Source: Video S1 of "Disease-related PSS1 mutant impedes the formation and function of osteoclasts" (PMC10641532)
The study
The authors make osteoclasts (multinucleated bone-resorbing cells) in vitro from wild-type mouse bone marrow cells treated with MCSF and RANKL. They use retrovirus to express wild-type phosphatidylserine synthase 1 (PSS1) or a mutant form found in patients with Lenz-Majewski syndrome, and examine osteoclast formation, activity, actin organisation and phospholipids.

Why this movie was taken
It is the control for a companion movie of osteoclasts expressing the mutant PSS1. The cells here carry only the F-actin reporter Lifeact-FusionRed (shown in grey; brighter means more F-actin) and no PSS1 construct. In osteoclasts F-actin forms podosomes, each with a dense actin core and a sparser surrounding cloud; podosomes can group into clusters. Single-panel confocal live imaging on collagen-coated glass at 37°C, one image per minute for 60 min. The file repeats images, so only about 62 of its 360 frames are distinct. No clock is printed. Scale bar 10 µm.

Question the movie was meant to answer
How do podosome clusters behave over an hour in an osteoclast without the mutant PSS1?

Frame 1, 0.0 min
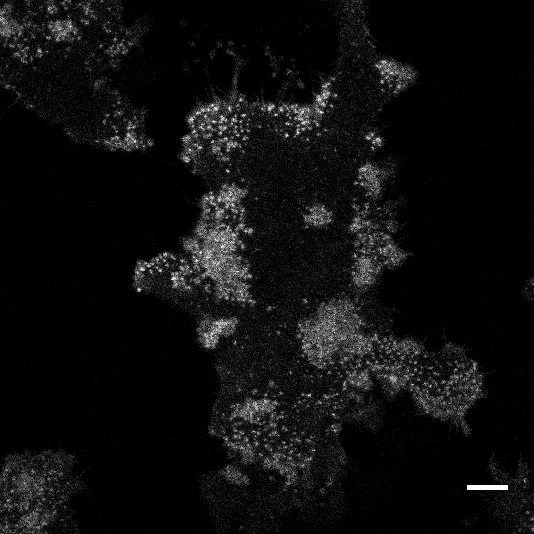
A large osteoclast fills the centre of the field, with parts of neighbouring cells around it. An osteoclast forms when MCSF- and RANKL-treated precursors fuse, and it grips its substrate through podosomes. Each podosome has an Arp2/3-nucleated actin core that pushes on the membrane, surrounded by a looser actin cloud linked to integrins. In other osteoclasts on glass, podosomes have a half-life of 2–4 min (PMC5070766), while their collective pattern matures from clusters to rings to a peripheral belt (PMC3457939), or to a sealing zone on bone. With such short-lived units, a cluster probably moves or vanishes mainly through the balance of core assembly and disassembly. This cell carries Lifeact-FusionRed alone, so it sets the baseline for cluster behaviour without mutant PSS1.

At the start the cell is in the clustered state, with no continuous belt or ring. Patches roughly 6 to 30 µm long lie mostly along its margins and on its lateral protrusions, and one small island sits in the actin-poor interior. In some patches cores stand apart as bright dots; in others they merge into dense, even actin, probably from tighter packing or a heavier cloud. Thin fibres trailing from the upper edge look like retraction fibres, suggesting that this edge recently withdrew. One frame cannot show which clusters are growing or dissolving.

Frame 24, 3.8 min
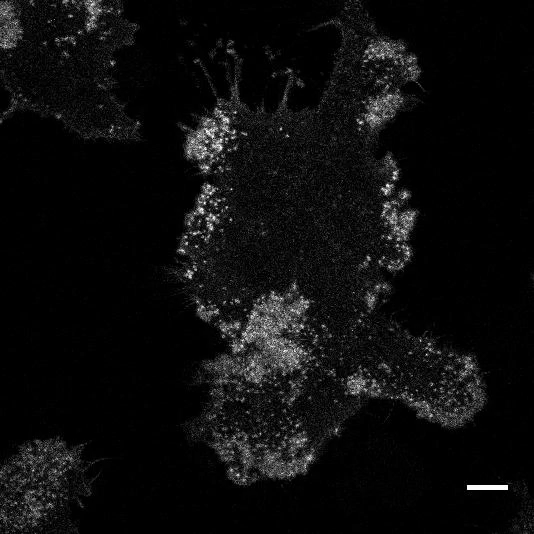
The osteoclast is already relocating its clusters by adding podosomes on one side while losing them on the other. The small interior island shrinks and disappears within about 2 min. Both flank clusters lose podosomes from their inner faces, so the left one thins to a marginal band, the right one shifts to outer lobes, and the actin-poor interior widens. The dense patch near the base of the right protrusion shifts about 13 µm across the cell, changing outline as it goes. Podosomes in other osteoclasts last only a few minutes, so this probably reflects assembly at its front and dissolution behind, rather than sliding cores.

Adhesion and cell shape change together. The left protrusion and lower end withdraw, while the upper-right extension gains a second cluster. The upper edge loses most of its cores and recedes slightly, exposing the thin fibres more clearly, which supports the retraction-fibre reading. Losing podosomes probably releases the edge, although contraction could also be pulling them apart.

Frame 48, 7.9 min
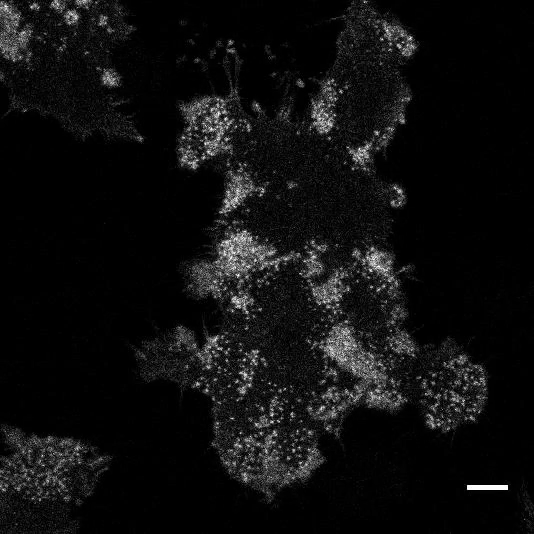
The osteoclast is replacing its podosome clusters within minutes. The large lower-central patch breaks up by 5.8 min into two dense clumps and a field of separate cores. At the right flank, a small cluster grows from about 6 to 13 µm across in 2 min, then opens into an arc with scattered cores behind it and splits. Assembly is probably continuing at its outer edge while older cores dissolve behind, a partial ring that does not last. Another dense patch forms near the base of the right protrusion and lengthens to about 20 µm between 7.2 and 7.9 min.

Fresh clusters look dense and even, then often resolve into separate cores. Some of the earlier difference in texture may therefore reflect cluster age, with cores spacing out or cloud actin thinning.

Both upper flanks lose podosomes and draw inward, though the left one later forms a new cluster. A new left protrusion, about 20 µm below the one that withdrew, spreads with diffuse actin but few cores, suggesting that membrane extension precedes podosome assembly there.

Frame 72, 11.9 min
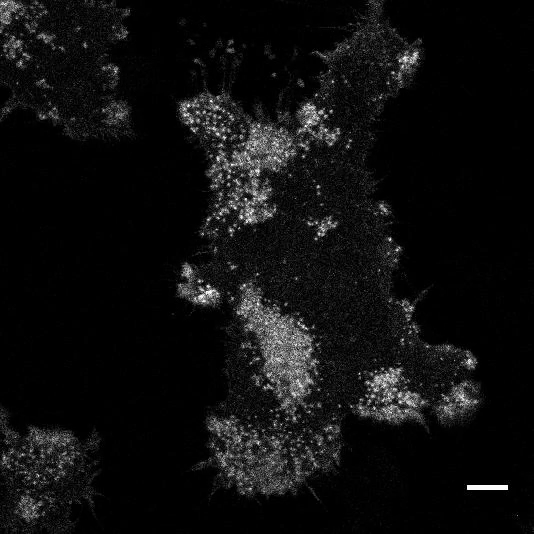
The osteoclast dissolves one set of podosome clusters and builds another on ground that was almost bare. By 9.2 min the dense patches right of centre have broken into chains of cores bordering actin-poor areas. These resemble partial rings but do not close, and by 9.9 min mostly scattered cores remain. A dense patch about 8 µm across, with a looser chain behind it, then appears in the lower centre by 11.2 min, and one image later a continuous cluster about 33 µm long fills that area. Such rapid growth points to many cores and their cloud assembling locally almost at once, perhaps from actin released elsewhere, rather than cores migrating in.

On the left flank, two patches merge and extend upward to join the upper cluster. The newest part is dense while the older part shows separate cores, supporting the link between texture and age.

The core-poor left protrusion withdraws without gaining many cores, probably because its anchorage was weak. A smaller, initially core-poor lobe just above it does fill with two podosome patches by 9.2 min, so membrane extension can precede podosome assembly but does not guarantee it.

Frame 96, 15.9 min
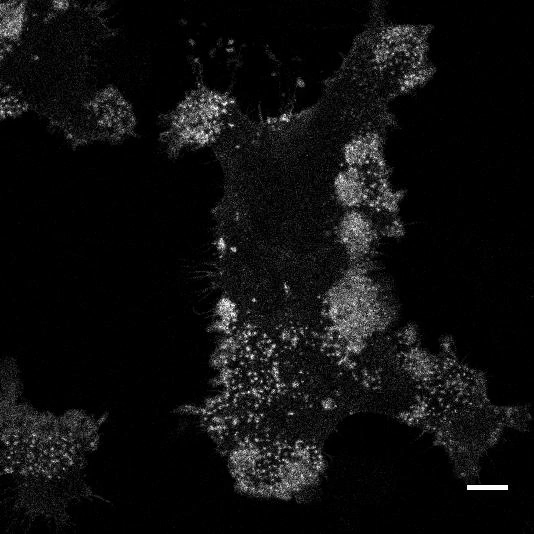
The osteoclast moves much of its adhesion from its left and centre to the right flank, again by local turnover. The large upper-left cluster thins into scattered cores by 13.9 min and is nearly gone by 15.9 min, except for a compact patch on the corner lobe. Meanwhile a few cores on the right flank grow into a dense cluster about 20 µm long by 15.2 min. The lower-central cluster hollows out, and a patch on its right side advances outward to become a dense mass. Together they make a nearly continuous column about 55 µm long. One minute after its dense phase, the right-flank cluster already shows separate cores on its outer side, supporting the age reading.

Clusters enlarge in the upper-right extension and right protrusion as both spread outward. Between anchored lobes, the upper edge and the lower-right edge bow inward, probably under contractile tension where podosomes have gone. The small left protrusion withdraws as it loses its cores, leaving fine fibres.

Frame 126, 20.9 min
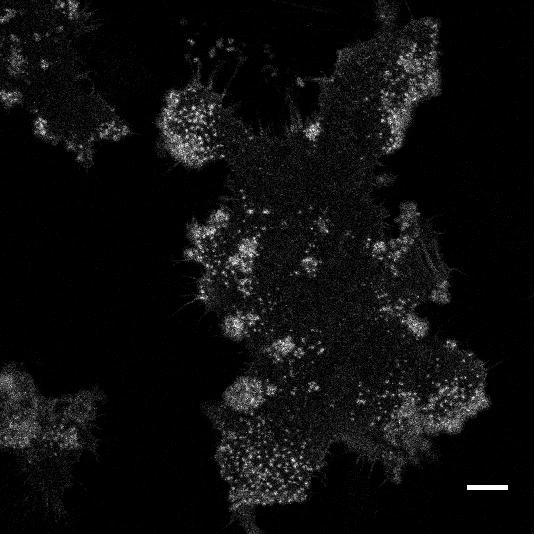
The osteoclast dismantles the right-flank column it had just built and spreads its edge beyond it. By 17.5 min the column fuses into a continuous band, then splits. Its upper inner part becomes an interior island about 27 µm long, while the lower part breaks into scattered cores by 19.2 min. The island shrinks, divides and is nearly gone by 20.9 min, so losing contact with the margin may deprive a cluster of new assembly.

Meanwhile, two small left-flank patches enlarge as that edge advances, then fragment. Core-poor sheets spread along the right flank and fill the bay beside the right protrusion; podosomes appear in both mostly afterwards, so membrane extension precedes podosome assembly here. The flank sheet advances about 20 µm by 19.2 min, then draws back about 8 µm and wrinkles into ridges by 20.9 min, with only a few cores to hold it. The right protrusion's thin tip withdraws, leaving a broad lobe lined with cores, and the upper-right extension gains a podosome band along its outer edge. The lower lobe resolves into separate cores, again consistent with cluster ageing.

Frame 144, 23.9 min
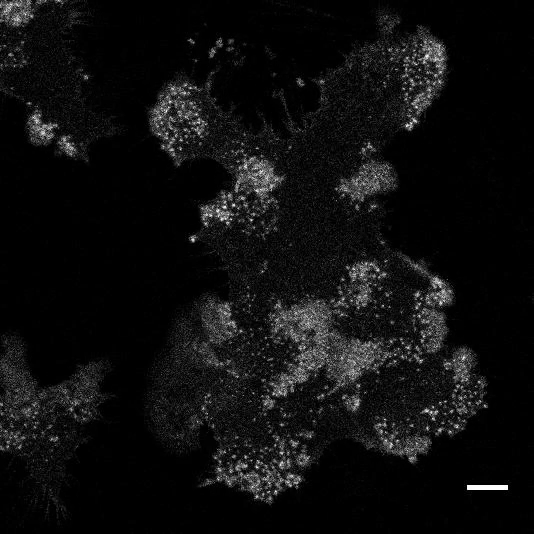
The osteoclast rebuilds its lower half in a wave-like burst of podosome assembly. Three small left-flank patches join within one minute into a dense curved cluster, which then advances inward at roughly 5 µm/min, leaving scattered cores behind. A second dense focus assembles about 10 µm ahead and fuses with it, so by 23.9 min a dense band crosses the interior toward the right flank. Assembly at the front and dissolution behind would explain this, perhaps because cores recruit neighbours. This growth weakens my suggestion that clusters need contact with the margin for new assembly.

Where the wave started, the left edge spreads a smooth, core-poor sheet about 15 µm outward, suggesting that lamellipodial actin takes over as podosomes turn over.

The right interior cluster is dense at 22.9 min and largely separate cores by 23.9 min, fitting the age reading. The upper-left cluster does so only in its lower part, while its dense front moves upward. A small patch on the upper right flank grows from about 3 to 14 µm long in 2 min. The left edge between clusters withdraws after losing podosomes, and the right flank below pulls in to a concave, actin-lined edge, probably under tension.

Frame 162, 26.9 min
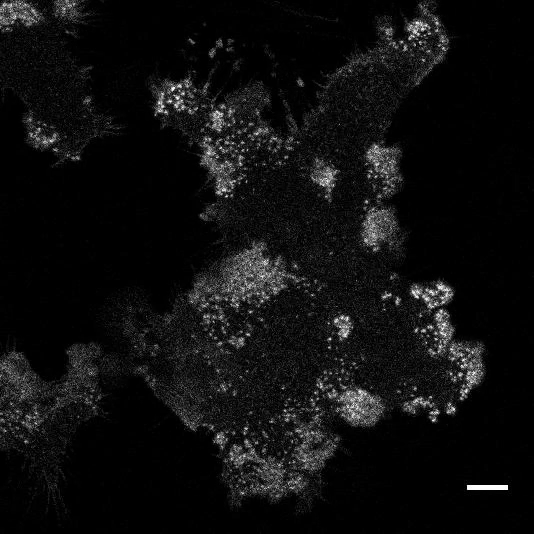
The osteoclast lets its podosome wave dissolve and starts another assembly burst beside the place where the wave began. The interior band resolves into separate cores by 24.9 min and breaks into scattered remnants a minute later. Two small dense patches on the left then merge within one minute into a cluster about 25 µm long, with sparse cores on its inner side. This cluster lies mostly on ground the wave did not use, so assembly shifts to a neighbouring site rather than restarting at once on spent ground, perhaps reusing actin freed by the dissolving band.

The core-poor left sheet spreads further by 24.9 min and then holds its area. Its lower part withdraws about 10 µm to a taut, straight edge, while its upper part extends faintly toward the neighbouring cell, possibly touching it. Diffuse actin can therefore keep a sheet spread for minutes with few podosomes.

The upper-right flank cluster hollows and splits into an isolated island and a marginal patch. A new dense patch forms below as the concave flank spreads outward again. The lower lobe regains dense actin among its separate cores, so texture probably reflects local renewal as well as one-way ageing.

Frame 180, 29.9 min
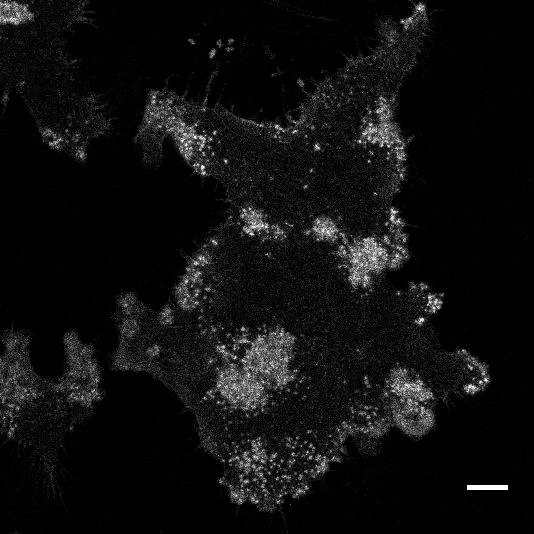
The osteoclast passes its podosome clusters to neighbouring sites within minutes. By 27.9 min the large left cluster breaks up, leaving a dense patch, scattered cores and two small dense foci deeper inside. These foci expand and meet, forming a two-lobed interior cluster about 20 µm across by 29.9 min. Growth this far from the margin further weakens the idea that new assembly needs the edge.

At the lower right, a second focus forms beside the existing patch. It becomes dense as the first resolves into separate cores, so the adhesion shifts about 12 µm by relay, perhaps because active podosomes promote nearby assembly or shed reusable actin. The right-flank cluster likewise advances inward, leaving older-looking cores at the margin.

The upper edge loses most of its cores and becomes a taut concave arc, while the upper-right extension and right protrusion narrow to tips that keep a few podosomes, probably pulled in by contraction. The left sheet gains small actin patches, but a gap now separates it from the neighbouring cell, so any contact was brief.

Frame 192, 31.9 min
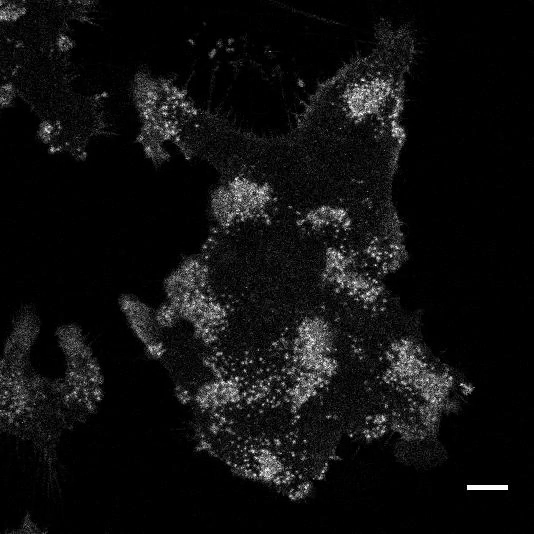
The osteoclast turns its newest interior cluster into two podosome fronts that move apart. The two-lobed cluster resolves into separate cores by 30.9 min. A minute later a dense band lies on the right and a smaller patch on the lower left, with sparse cores between. The band has advanced about 11 µm in 2 min, close to the earlier wave's speed, so outward assembly with dissolution behind is again likely. The right-flank cluster also opens, its denser band advancing inward and leaving scattered cores at the margin.

Meanwhile, the left-flank cluster enlarges inward, the cluster at the left waist grows to about 14 µm across, and the upper-right extension gains a cluster, as the lower lobe loses many cores and draws up. The osteoclast is redistributing adhesion rather than losing it, though one actin pool feeding all these sites remains a guess.

The right protrusion's tip shrinks to a speck as its cores disappear, while the neighbouring cluster elongates toward it and a core-poor sheet spreads below. The left sheet narrows to a finger despite its actin patches, so these anchored it only weakly.

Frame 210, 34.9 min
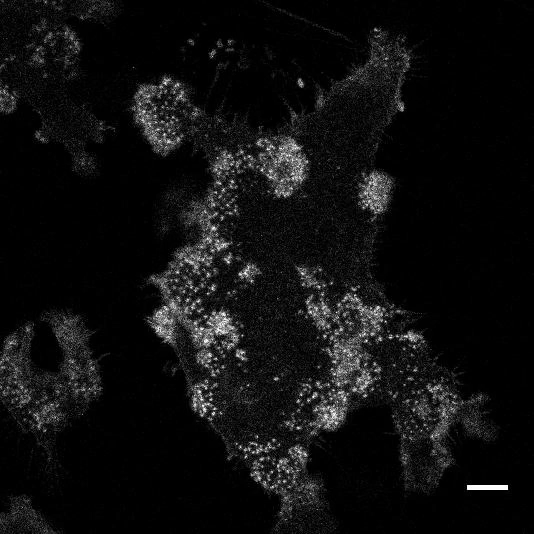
The osteoclast clears podosomes from its interior as its fronts reach the flanks. The rightward band merges with the right-flank cluster by 33.9 min, forming an irregular column. The opposite front shrinks to a small marginal patch, and the cores between them vanish.

The left-waist cluster advances about 13 µm inward and upward in 3 min, leaving separate cores along the margin. This again fits assembly ahead of dissolution. The upper-right extension loses its cluster, while a few cores on the bare right edge grow into a dense patch 8–11 µm across within 2 min. Released actin may feed this growth, but the movie cannot trace it.

Core-poor sheets spread from the lower lobe and right protrusion, while the bay between them deepens where podosomes disappeared. The left finger retracts to a compact patch. In the upper-left neighbour, a dense focus opens into a ring-like cluster about 11 µm across within one minute, so this behaviour is not unique to the central cell.

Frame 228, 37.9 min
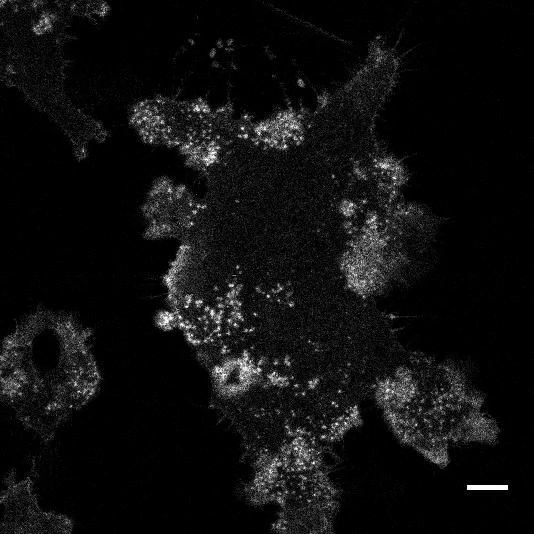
The osteoclast dissolves its right-flank column and rebuilds adhesion higher on the same side. The column breaks into scattered cores, while the young right-edge patch spreads downward and opens by 36.9 min. A minute later a dense cluster nearly 20 µm long lies below it, and a core-poor sheet extends about 12 µm beyond, so cluster growth and membrane spreading are locally coupled here.

On the left, an interior focus becomes a dense patch by 35.9 min, opens into an arc and is mostly remnants by 37.9 min: a whole cluster cycle in about 3 min. Sparse foci nearby then become a ring-like cluster about 10 µm across. The left flank loses its cores and draws in about 2 µm behind a smooth actin rim. Because this rim retreats, it is more likely cortical actin under tension than a lamellipodium. Just above, a core-poor sheet extends about 10 µm further by 36.9 min, then pulls back to a rounded lobe.

The upper cluster advances about 9 µm to the margin. Cores now populate the once core-poor lower and right sheets, supporting extension before podosome assembly there, whereas the left-waist bay deepens by about 6 µm where cores disappeared.

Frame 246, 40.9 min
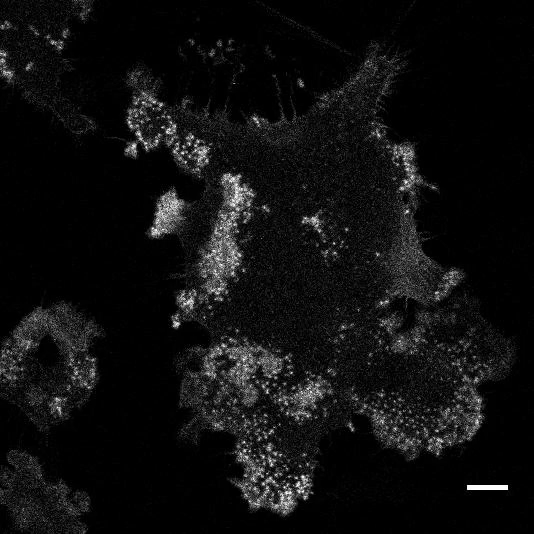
The osteoclast sends its right-flank adhesion inward as a podosome wave and rebuilds on the opposite flank. The dense right cluster grows to about 25 µm by 38.9 min, then its inner side advances while the rest breaks into scattered cores. By 40.9 min only a small interior remnant survives, so assembly at the front failed to keep pace with dissolution. The sheet outside it draws back to a concave, actin-lined edge.

On the left, the smooth actin rim fades, and separate patches just inside it grow and join into a column about 30 µm long by 40.9 min. Released actin may contribute, but neighbouring patches could simply recruit cores between them.

The lower-left ring fills within one minute instead of expanding, as a core-poor sheet spreads outside; it then reopens irregularly. The right protrusion spreads upward and nearly closes its bay, while its cores line its outer border in a belt-like arc, perhaps briefly stable. The upper cluster dissolves, and that edge again bows inward.

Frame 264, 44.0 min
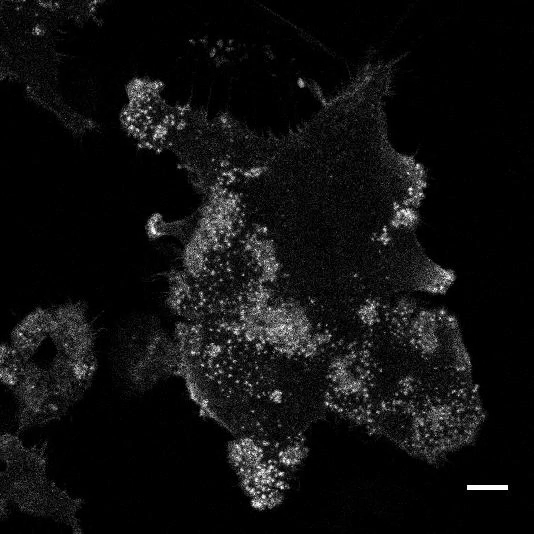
The osteoclast joins its left-flank column to its lower-left cluster, then splits the combined adhesion into separating fronts. The column widens by 41.9 min and fills the bare gap below within another minute, closing the waist bay. It then hollows: by 44.0 min a marginal band and an inner band flank sparse cores. The inner edge advances about 8 µm in 3 min, slower than earlier waves. Below it, a small focus grows into a dense interior patch nearly 20 µm across, while the former lower-left cluster thins to scattered cores. Assembly ahead and dissolution behind again fit.

As that cluster clears, the lower-left edge withdraws by about 4–8 µm behind a smooth actin rim, probably cortex under tension. From the waist just above, a faint, core-poor sheet spreads about 16 µm outward, probably driven by lamellipodial actin. The small left lobe shrinks to a stalked knob as its actin patch contracts.

The right interior remnant disappears. The right protrusion's belt-like arc breaks into separate patches, so the stability I suggested lasted only about a minute.

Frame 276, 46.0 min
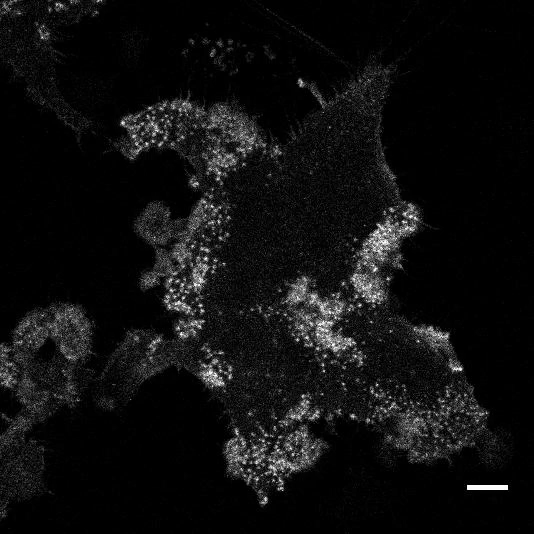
The osteoclast sends its interior podosome front rightward while a second cluster grows in from the right edge to meet it. By 45.0 min the upper inner band is down to a few cores. The dense interior patch has become an oblique band whose leading side advances about 9 µm in 2 min, faster than the earlier inner edge and close to the previous waves. The right-edge cluster elongates inward to about 25 µm, and by 46.0 min only scattered cores separate the two. Assembly toward each other could reflect mutual recruitment, but coincidence is possible.

On the right, the core-poor finger below this cluster retracts, again suggesting weak anchorage. On the left, the marginal band resolves into separate cores, while a dense new cluster forms on the upper flank beside the corner lobe's older-looking cores, fitting the age reading. The shrunken left knob spreads again as a core-poor lobe, so its retraction was reversible. The lower-left edge bows inward beneath the waist sheet, probably under tension.

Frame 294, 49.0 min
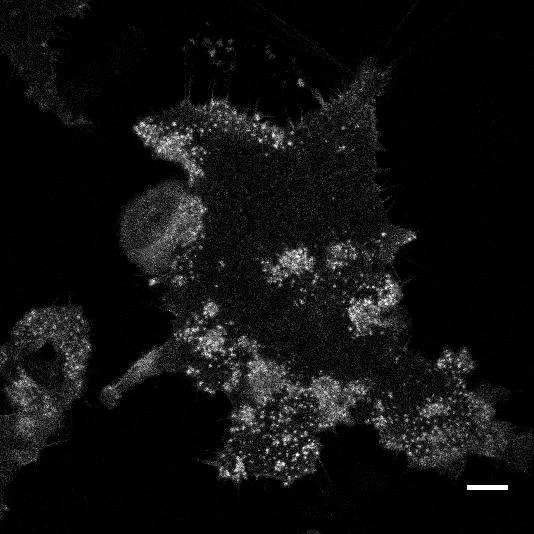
The osteoclast's two approaching podosome fronts meet only through a thin string of cores at 47.0 min, then fail to fuse. The interior band shrinks to an island as its lower part disappears, while the right-edge cluster widens inward. By 49.0 min that cluster has also broken into two patches, and the nearby edge has drawn in. This weakens my mutual-recruitment idea. Recently used ground may briefly resist reassembly.

Adhesion rebuilds along the bottom instead. A small cluster at the lower lobe's base grows to about 15 µm by 48.0 min, then opens into an arc. New dense actin joins it to the left-waist cluster, forming a patchy band nearly 50 µm long above separate, older-looking cores.

On the left, the knob spreads from about 9 to 20 µm with diffuse actin, gaining cores mainly on its inner side as the adjacent band thins, whereas the waist sheet retracts to a narrow process. Along the upper edge, dense actin shifts back to the corner lobe, again suggesting local renewal.

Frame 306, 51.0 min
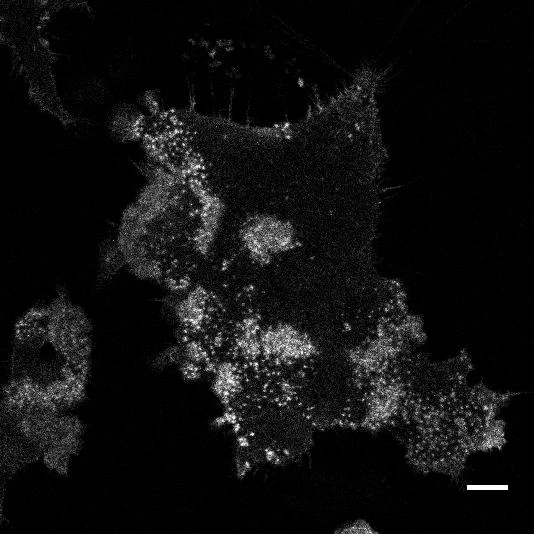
The osteoclast replaces its patchy lower band with podosome fronts heading inward and toward the right flank. The cluster above the lower lobe condenses by 50.0 min, and by 51.0 min its dense face lies about 10 µm deeper than at 49.0 min, an advance of about 5 µm/min, trailed by separate cores while the lobe itself empties. This again fits front assembly with dissolution behind. Its neighbour relays rightward and joins the right-edge cluster in an irregular column about 35 µm long.

The interior island nearly dissolves by 50.0 min, but a dense, even patch 12 µm across stands partly beside its remnants a minute later. A failing front can therefore restart; its shift toward less recently used ground is compatible with local refractoriness but does not prove it.

On the left, the corner cluster resolves into separate cores, and the broadened knob closes the gap beneath it, backed by a podosome band. The core-poor waist process and right point retract. The upper edge loses most of its cores and bows inward, again probably under tension.

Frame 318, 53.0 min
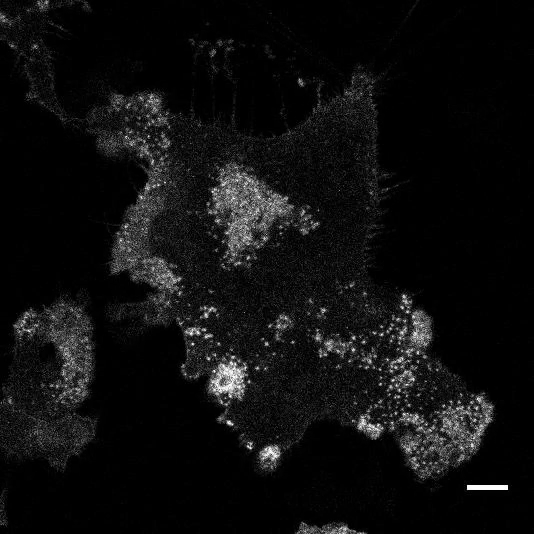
The osteoclast concentrates its adhesion in the interior as most of its lower podosome array dissolves. The restarted island grows from about 13 µm across to about 21 by 25 µm in 2 min. On its left, the flank band breaks into scattered cores by 52.0 min and leaves a small dense patch, which the island then incorporates. The island takes in this surviving patch and fresh interior ground but none of the ground the band has just vacated, which fits a short local refractory period, and the growth again needs no margin contact.

Below, the inward front shrinks to about 8 µm by 52.0 min, then to a few cores, so assembly there fails. The right-flank column splits and becomes mostly separate cores. Released actin may feed the island, but the timing alone cannot show it. By contrast, the left-waist cluster persists and opens into a ring about 9 µm across.

The upper-left lobe spreads toward the neighbouring cell's process, perhaps touching it. The right protrusion withdraws its points into a rounded lobe packed with cores, and the emptied lower lobe retracts around one small ring-like cluster, suggesting that podosomes hold its tip.

